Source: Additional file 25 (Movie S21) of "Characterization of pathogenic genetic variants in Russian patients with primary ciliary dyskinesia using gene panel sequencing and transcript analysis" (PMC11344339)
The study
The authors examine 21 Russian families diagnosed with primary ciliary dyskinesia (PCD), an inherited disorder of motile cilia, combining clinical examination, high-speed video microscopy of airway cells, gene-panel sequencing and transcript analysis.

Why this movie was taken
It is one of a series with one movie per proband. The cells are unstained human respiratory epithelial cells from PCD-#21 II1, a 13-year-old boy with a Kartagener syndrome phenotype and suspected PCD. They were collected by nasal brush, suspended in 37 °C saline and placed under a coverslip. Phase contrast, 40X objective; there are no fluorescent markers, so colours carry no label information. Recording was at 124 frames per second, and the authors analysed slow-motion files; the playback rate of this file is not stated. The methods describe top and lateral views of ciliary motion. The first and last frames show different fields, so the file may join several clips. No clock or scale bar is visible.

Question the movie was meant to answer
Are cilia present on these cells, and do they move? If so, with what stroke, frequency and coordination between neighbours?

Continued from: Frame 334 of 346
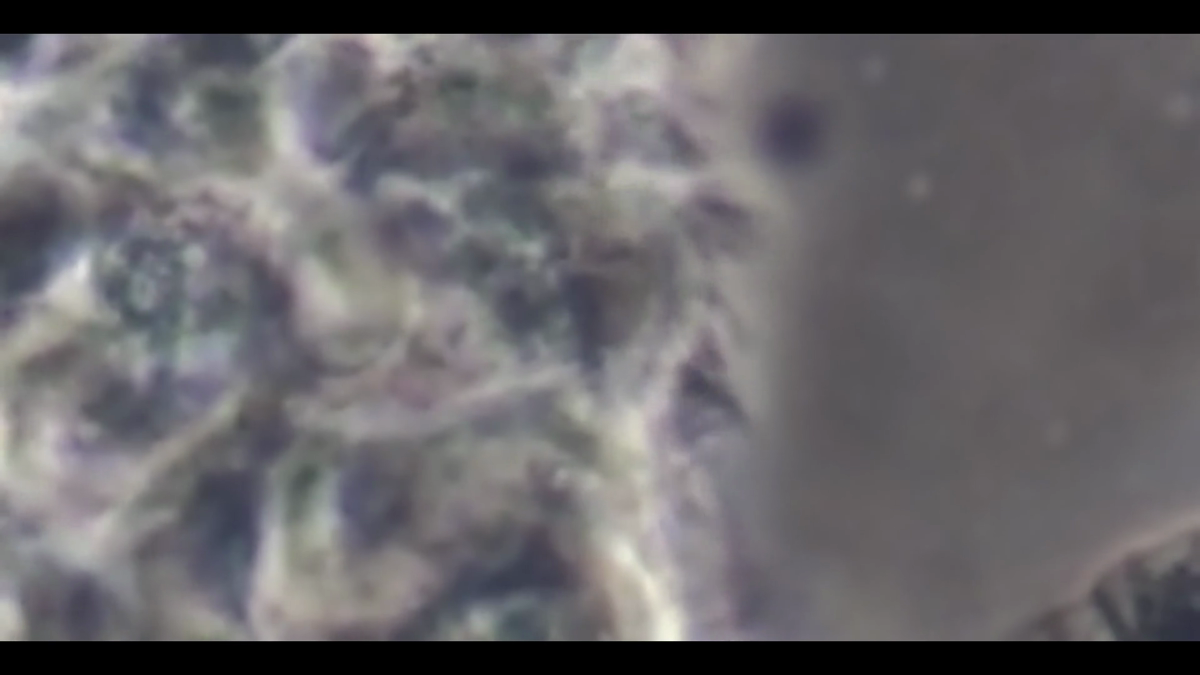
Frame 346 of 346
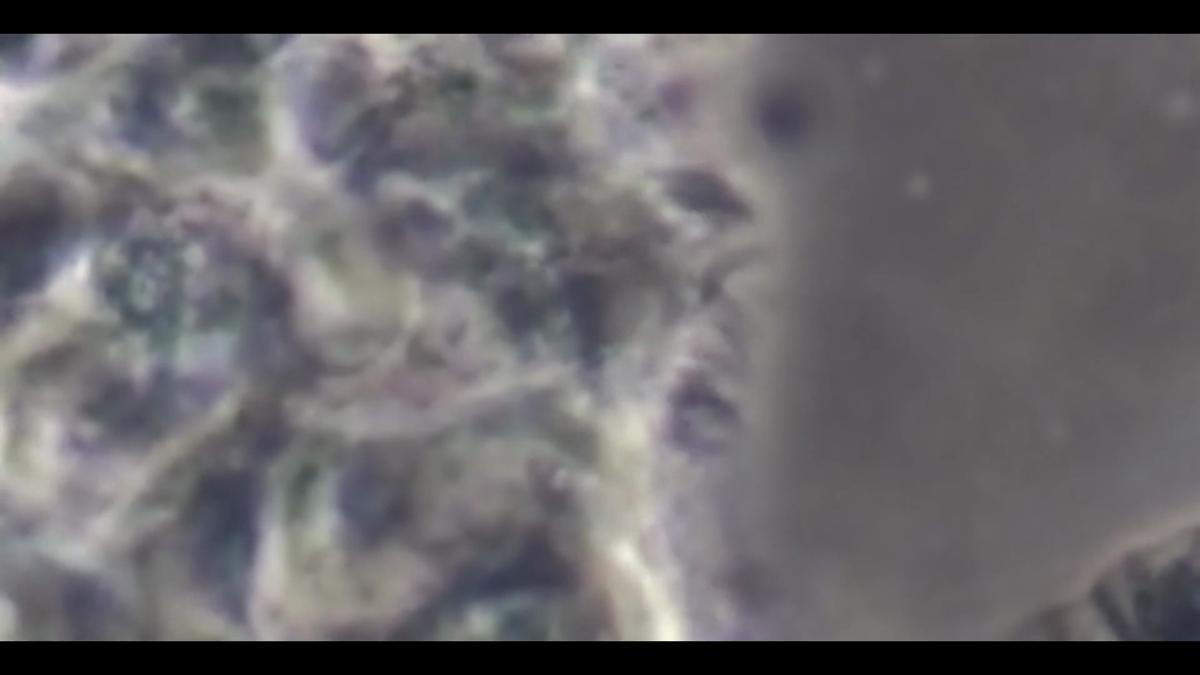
The cilia beat to the end of the movie, and consecutive frames now catch part of a stroke. The upper tuft changes from a rounded clump to a pointed bundle lying partly along the border, then swings out until its tip faces the saline. Just below it, curved shafts finally arch outward, again consistent with dynein-driven bending along the axoneme. The lower tuft goes from compact to slanting and back toward compact in roughly 10 to 12 frames, close to the 13-frame rhythm of the lowest cilia, so it need not have a tempo of its own.

The dark body has just been pushed to its lowest point and now returns toward the upper border unevenly, pausing midway. This is the slow phase of its rocking: a quick push toward the lower border followed by a slower recovery, as a fast stroke and slower return of the cilia would produce.

The opposite striated edge remains still. This boy's cells therefore have cilia, and many are motile. The interval is too short to show a full wave or any net transport, and residual motility does not exclude PCD.

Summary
Multiciliated airway cells move fluid when axonemal dyneins use ATP to slide microtubule doublets, and the axoneme turns that sliding into cyclic bending. Some of this boy's cilia do this. In the first field (frames 1–201), probable cilia on one short stretch of a cell border beat from the first frames to the last, passing through upright, hooked and slanting postures every 14 frames. A fainter neighbouring stretch repeated about every 17 frames, and weaker rhythmic changes lay near both ends of the boundary, while dark striations at its upper end stayed still.

The movie cut to other cells at frame 202. Through frame 346, several neighbouring tufts along a longer border kept changing lean and shape while most cell bodies held still. Some bundles curved along their length, as dynein-driven bending would produce. Dark fronts repeatedly passed from the middle border to the upper tufts, probably a metachronal wave. A dark body beside the cilia rocked every 13 to 14 frames on average without being carried away, and a striated edge across the saline stayed still. Beating did not stop in either field.

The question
The movie answers much of it. Cilia are present and many move: this is clear in the second field (compare frames 290 and 346) and probable in the first (frames 133 and 201). The main rhythm is 13 to 14 frames in both fields, about 9 beats per second if file frames are consecutive camera frames. Regular jumps in the motion suggest that roughly one camera frame in five was skipped, which would make it about 7. Healthy children in one study averaged 10.1 Hz (PMC7545929), so this might be somewhat slow, but the time base is uncertain. The upper and middle tufts of the second field repeat at about half this rate. Coordination is partial: ordered fronts in the second field, unequal tempos in the first. Some bundles bend along their length, but no shaft could be followed through power and recovery strokes, so amplitude and stroke pattern remain unjudged. Complete immotility of all cilia is excluded; PCD is neither confirmed nor excluded.

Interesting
1. Moving and apparently still regions occur in one sample. The still striations in the first field and the edge across the saline may be immotile cilia, through patchy dynein loss or brushing damage, or may not be cilia at all. Healthy children also had dyskinetic cilia on about a fifth of edges (PMC7545929), so patchiness alone is not diagnostic. Low to moderate confidence. Dynein-arm and acetylated-tubulin staining, and repeat imaging after air–liquid interface culture, would help separate these.

2. Tempo differs along a border. In the first field, neighbouring stretches repeat every 14 and 17 frames; in the second, the lowest cilia repeat every 13 frames but upper and middle tufts every 24 to 27, with the dark body swinging strongly and weakly in turn. This could mean weak hydrodynamic coupling, uneven dynein activity, or two overlapping groups beating alternately. Moderate confidence in the tempos, low in the cause. Following single cilia at higher magnification would test it.

3. The dark body jumps toward the lower border in about 5 frames and returns in about 8, while the fronts travel the other way. If the body follows the flow, the fast stroke opposes the wave, an antiplectic arrangement. It shows no net travel, so flow may be mostly reciprocal, or the body is tethered. Moderate confidence in the rocking, low in the cause. Tracking free beads near the border would measure transport.

